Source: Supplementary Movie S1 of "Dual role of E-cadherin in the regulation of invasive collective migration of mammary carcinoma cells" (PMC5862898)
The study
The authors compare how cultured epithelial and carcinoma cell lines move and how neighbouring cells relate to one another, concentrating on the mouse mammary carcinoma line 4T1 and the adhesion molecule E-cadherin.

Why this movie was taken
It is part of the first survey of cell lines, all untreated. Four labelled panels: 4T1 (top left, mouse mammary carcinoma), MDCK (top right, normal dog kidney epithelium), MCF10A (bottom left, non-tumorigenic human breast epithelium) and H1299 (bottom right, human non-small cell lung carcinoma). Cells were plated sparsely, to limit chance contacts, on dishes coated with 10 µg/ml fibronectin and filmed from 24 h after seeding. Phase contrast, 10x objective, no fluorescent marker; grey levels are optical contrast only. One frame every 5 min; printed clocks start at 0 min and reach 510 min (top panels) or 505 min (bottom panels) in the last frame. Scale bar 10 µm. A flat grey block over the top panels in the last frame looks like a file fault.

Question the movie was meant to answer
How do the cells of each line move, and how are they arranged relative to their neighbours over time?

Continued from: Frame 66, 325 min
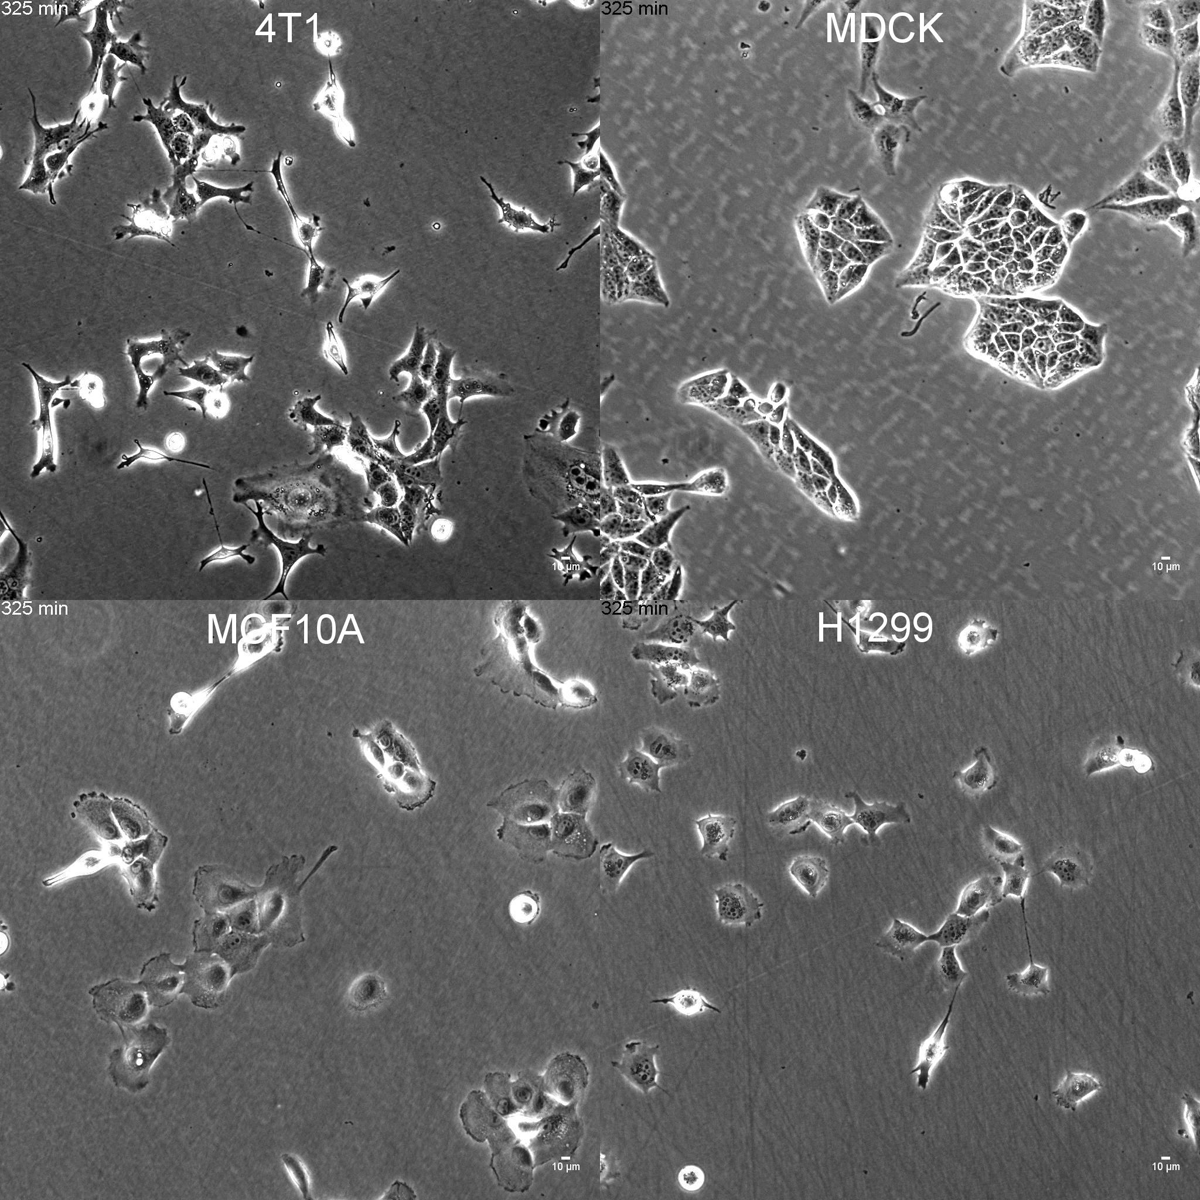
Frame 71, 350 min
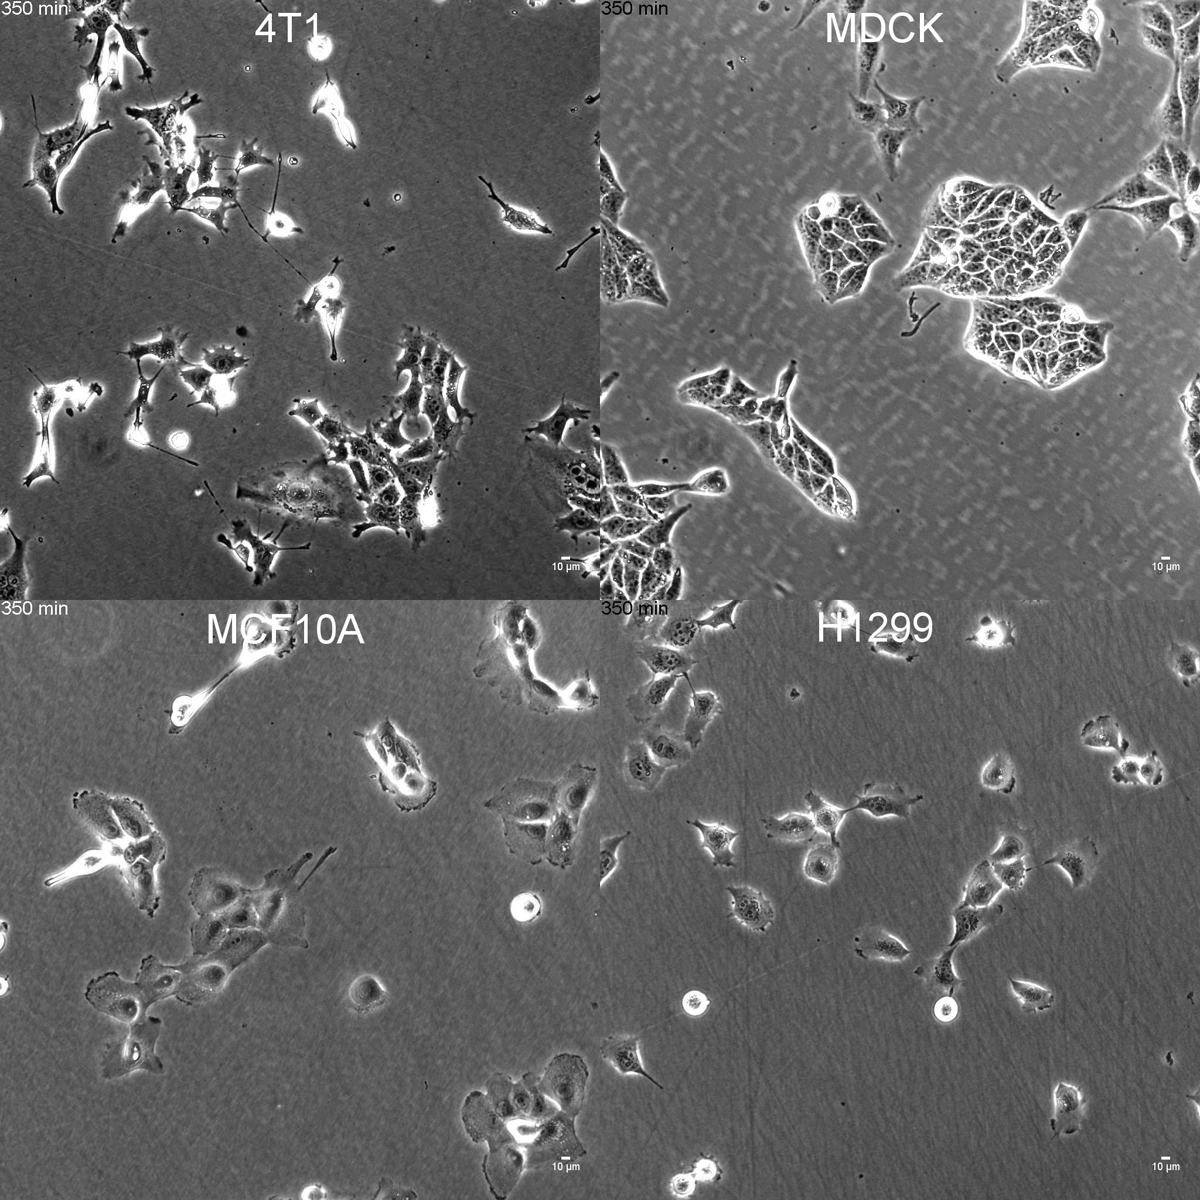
4T1 cells now build a new small group by splitting an old chain. By 330 min the outlying chain parts. Its lower cell touches the former spindle, whose process reaches the lone cell below; the spindle then rounds and the lone cell closes in, until all three are packed together by 345. A protrusion that grips and then contracts would explain this sequence, although ordinary crawling could contribute. A long thread still tethers the trio to the upper cluster, while the chain's upper cell is left behind, rounded on its own thread.

The lower sheet draws in a side arm and tightens, and the round cell beside it attaches by 340, favouring temporary weak grip over detachment. A small-group cell stretches down to join the tailed cell beside the round loner.

H1299 loses one thread, but another shortens as its rounding cell reaches the chain; a rounded cell becomes two, probably by division. MCF10A groups keep their members. MDCK's rounded bridging cell respreads at its island's edge, and the elongated island sends a narrow arm out from its side by 350, so islands change outline while their cells stay joined; several cells round within them.

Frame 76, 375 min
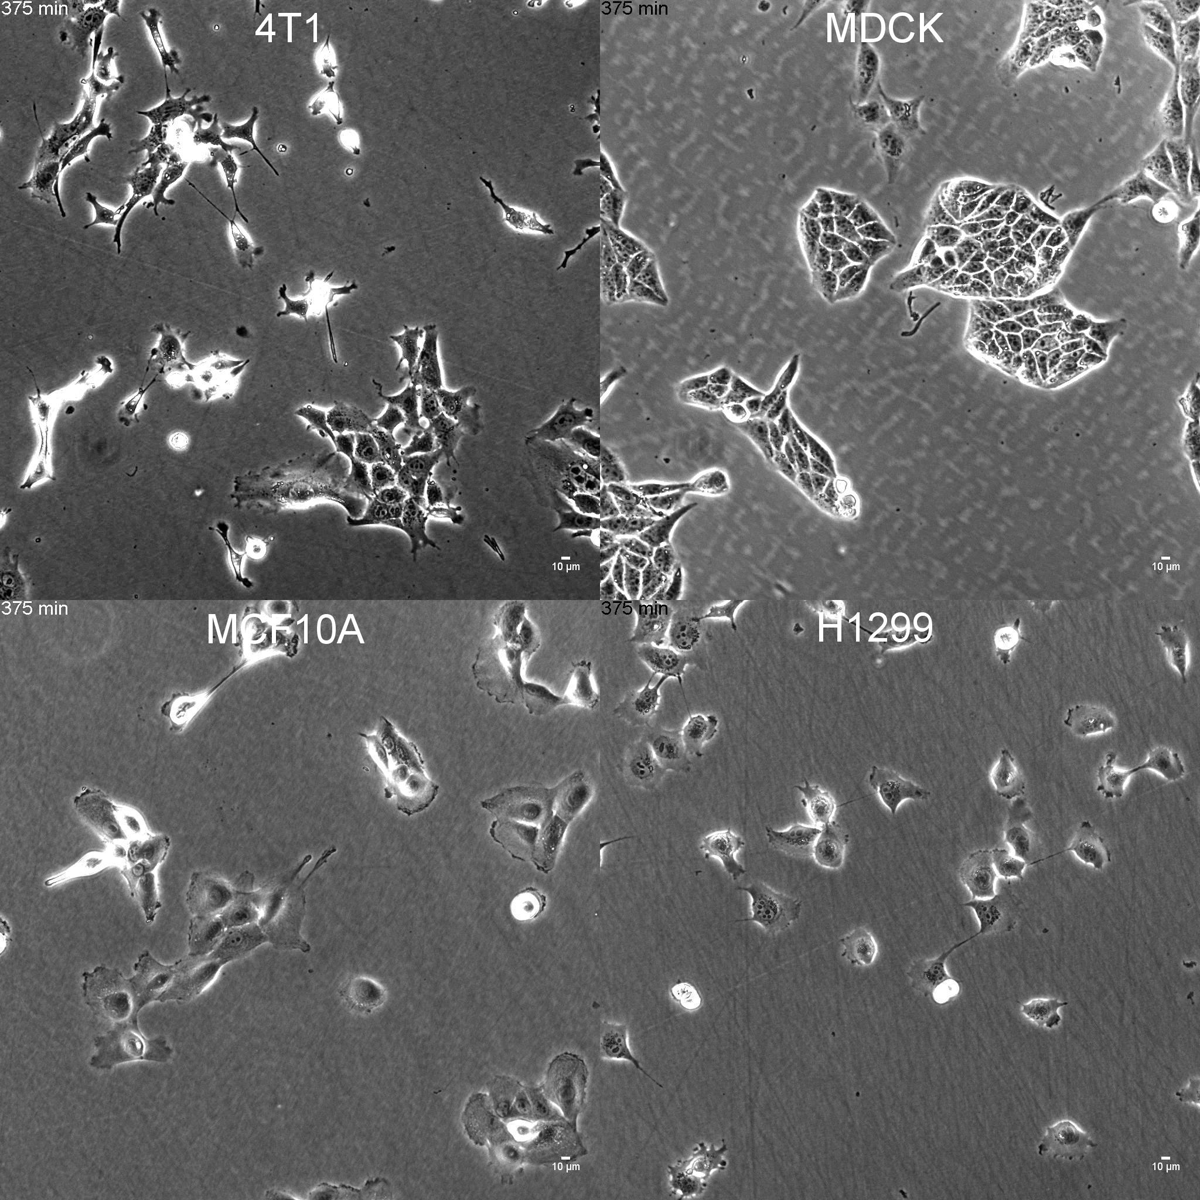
4T1 cells are pulling stragglers back into groups, yet reabsorption does not hold them. The rounded upper cell of the split chain is drawn along its shortening thread and reaches the upper cluster by about 360 min. From 365 a cell, probably the same one, stretches out again and by 375 hangs on thin, taut processes. The trio loses its long tether to that cluster by 365 but contracts into a compact, spiky clump, so the neighbours' grip outlasted the distant link. The tailed cell of the small group retracts its tail within five minutes, rounds, then respreads alongside its neighbours, as expected when rear adhesions release. The lower sheet flattens in its refractile cell and packs tighter, while a cell rounds out of the spiky group beneath it.

In H1299, two rounded cells each become two, probably by division, and a pair separates on a thread. MDCK cells that had rounded respread within intact islands, and MCF10A groups keep their members, so turnover there stays low.

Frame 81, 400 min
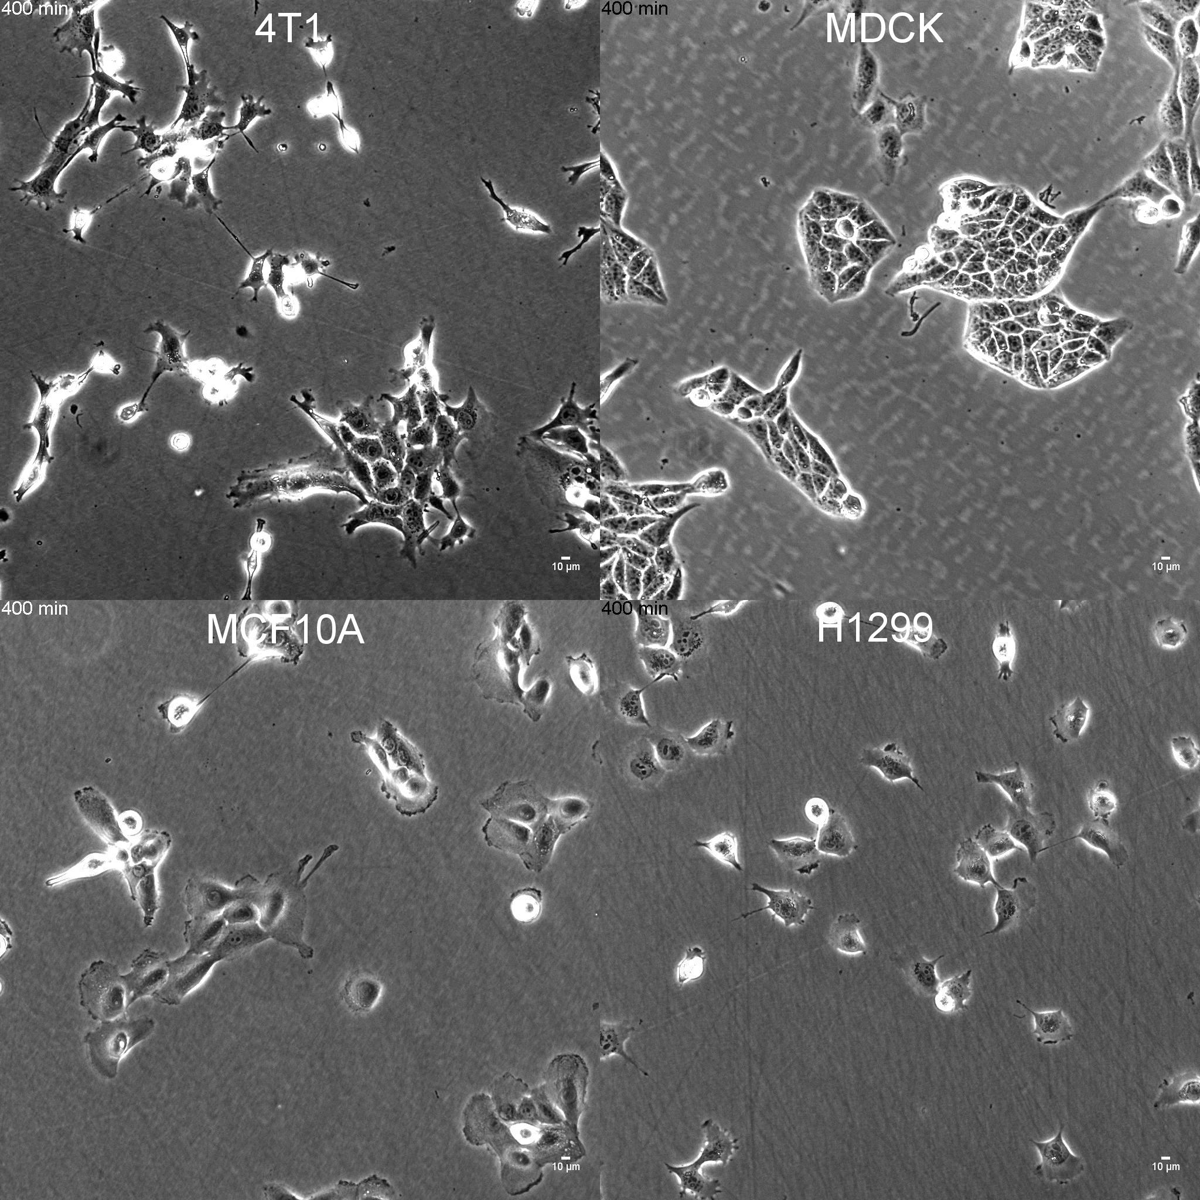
4T1 cells now turn a straggler into a bridge between groups. The cell hanging below the upper cluster crawls away from it on a lengthening, straight thread, touches the trio by about 385 min and settles against it by 390. This restores the connection lost at 365: the cell gripped its new neighbour without releasing the old one, so the thread probably carries tension between them. The trio meanwhile loosens from its compact clump, spreading with one member rounded. On the cluster's other side, a cell pulls out by 390 and stays tethered by a long thread, which looks beaded by 400, perhaps as it thins. A small spindle beyond the lower sheet meets its edge by about 385 and is absorbed, while the small group's bright cells round up but stay together.

MCF10A also sheds a cell through a tether: the bright end cell of the upper right group separates on a thin thread by about 385 and is free by 400, so membership there is not absolute. H1299's chain drops its lower cells, while a bottom cell resolves into two, probably daughters. Several MDCK cells round, probably for mitosis, within intact islands.

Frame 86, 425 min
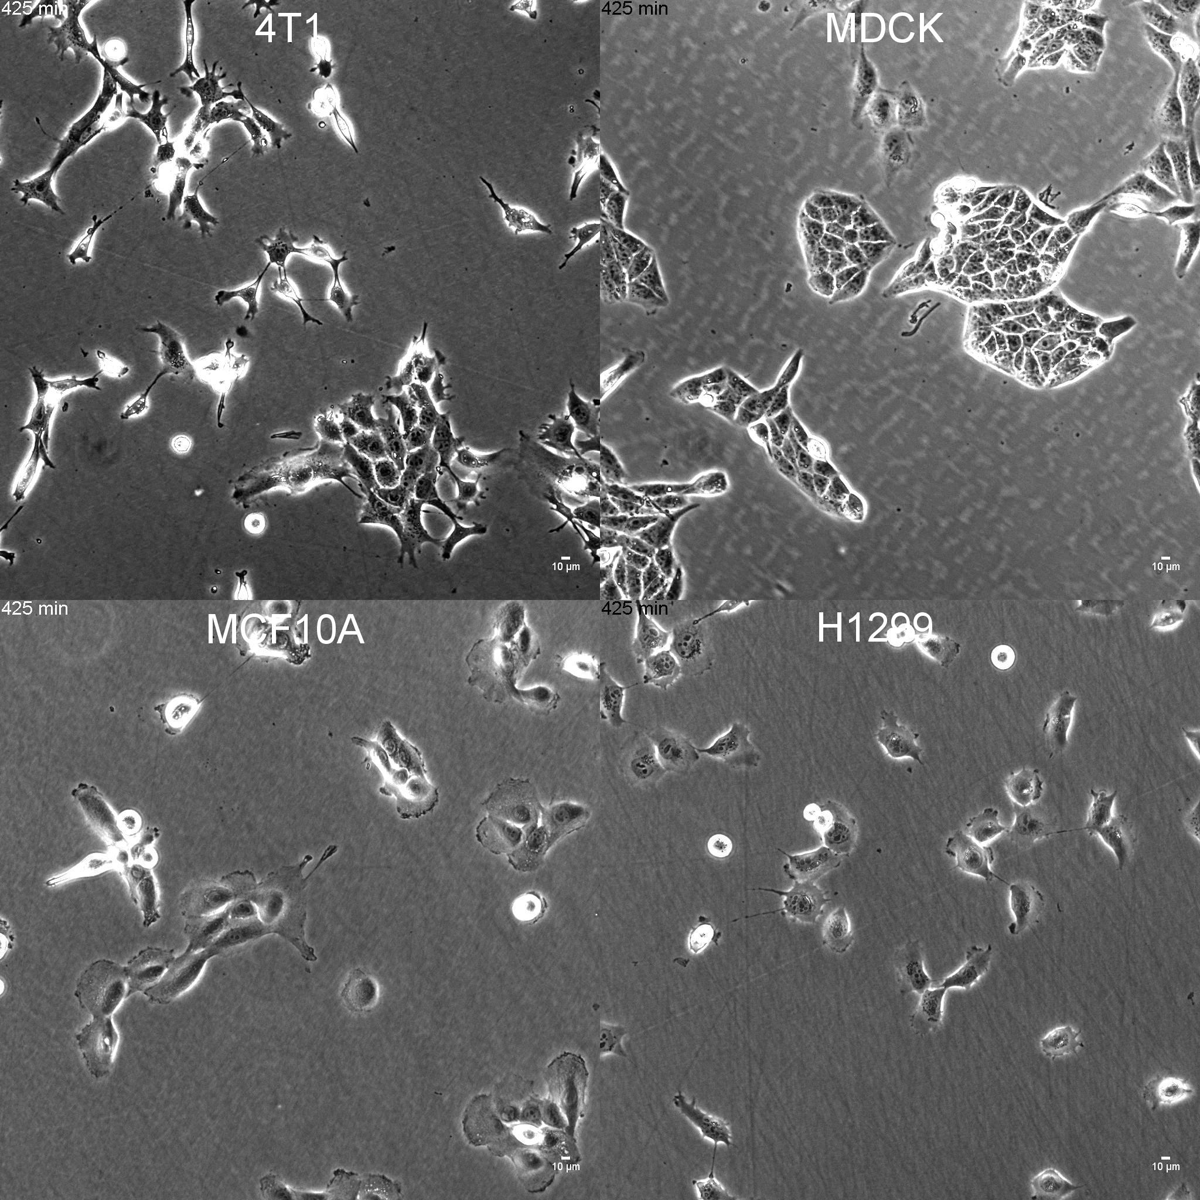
4T1 cells now let a compact clump open into a chain without its members letting go. The trio's link to the upper cluster is gone by 405 min; its rounded cell then flattens, and the group spreads into an open arch of several cells joined by narrow bridges. Outward traction probably pulls these cells apart while the remaining contacts hold; the extra bodies may be overlapping cells resolving or daughters. The cell on the beaded thread respreads and elongates along it, so beading did not mean imminent breakage.

The lower sheet stays cohesive while an edge cell stretches a process towards the neighbouring group and nearly reaches it. Below, a rounded cell parts from its elongated partner by about 415 and stays alone.

H1299 shows similar stretching: two cells separate on a thread, three spread into a loose chain, and a rounded cell becomes two, probably by division. In MCF10A, the long thread between a bright cell and the topmost group thins steadily and is barely visible by 425, while the central group holds. MDCK cells round and respread within intact islands.

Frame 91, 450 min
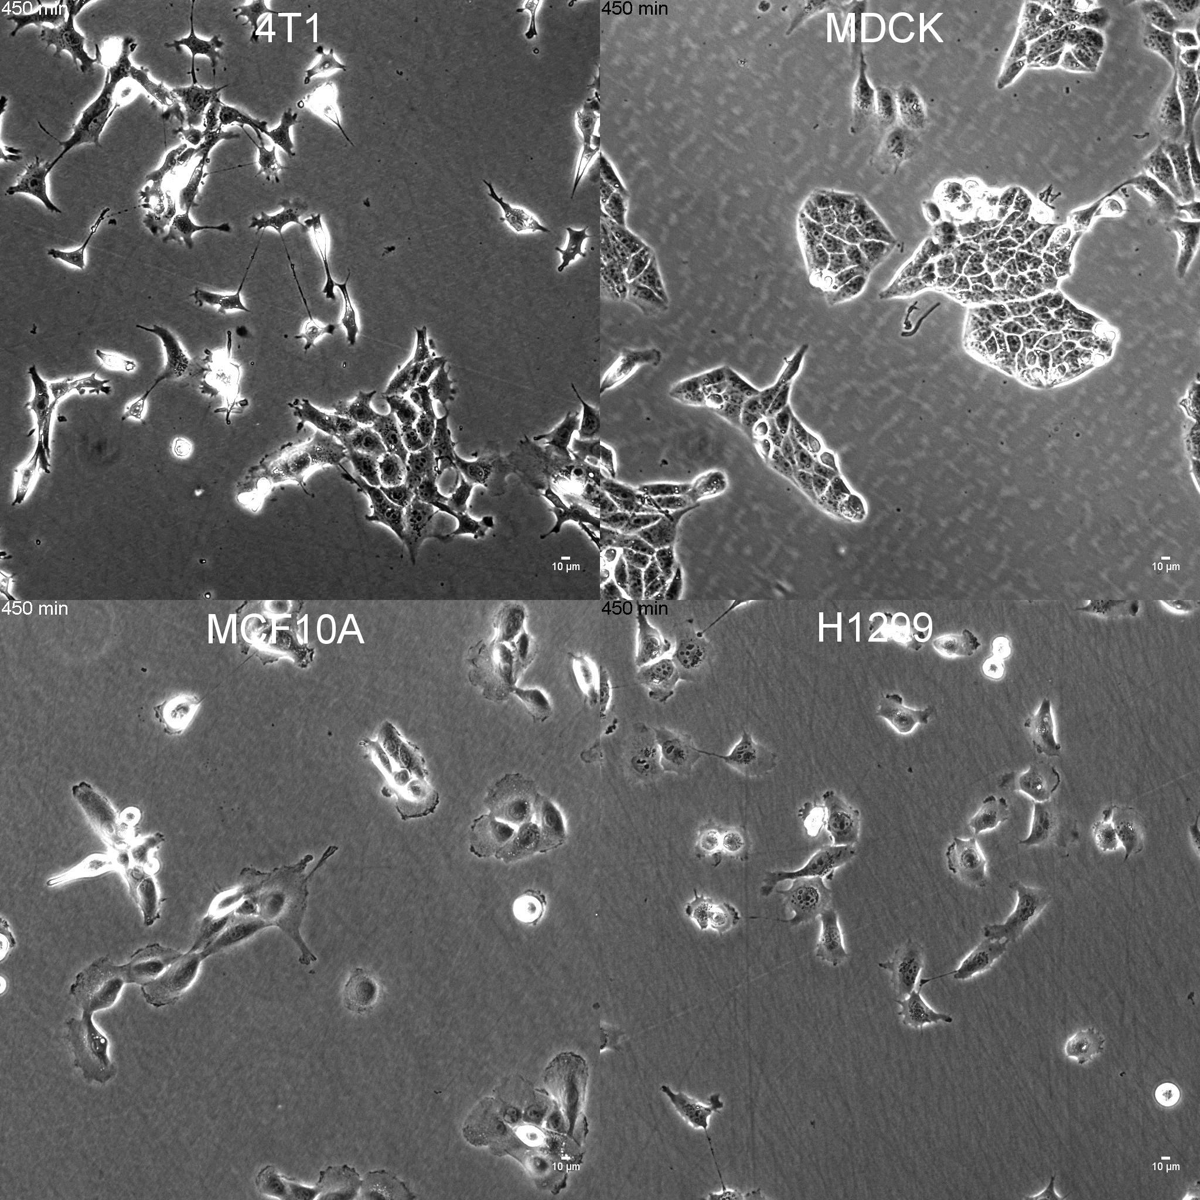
4T1 cells now swap one contact in the arch for another while long tethers preserve older links. The arch's right-hand pair detaches from its top cell by 435 min, the upper of the two rounding briefly, then stretches out and by 445–450 links the top cell to the lower one again. Meanwhile the middle and left cells move outward on lengthening, straight threads; the middle cell meets the lower right cell by 450 while still tethered above. Traction probably draws out threads that outlast the broad contact.

The lower sheet and the neighbouring group reconnect: its reaching edge cell meets a flat lamella from the other side by about 435, and by 450 a thin, spread layer fills the gap, so they are rejoined more than three hours after their thread failed. The rounded loner below the sheet drifts up to the broad edge cell and joins it by 450.

H1299 cells also swap: one leaves the trio by about 440 and joins a nearby cell, a thread later spanning back to its old partners. Three rounded cells each become two, probably by division. MCF10A's four-cell group compacts, and MDCK cells round within intact islands.

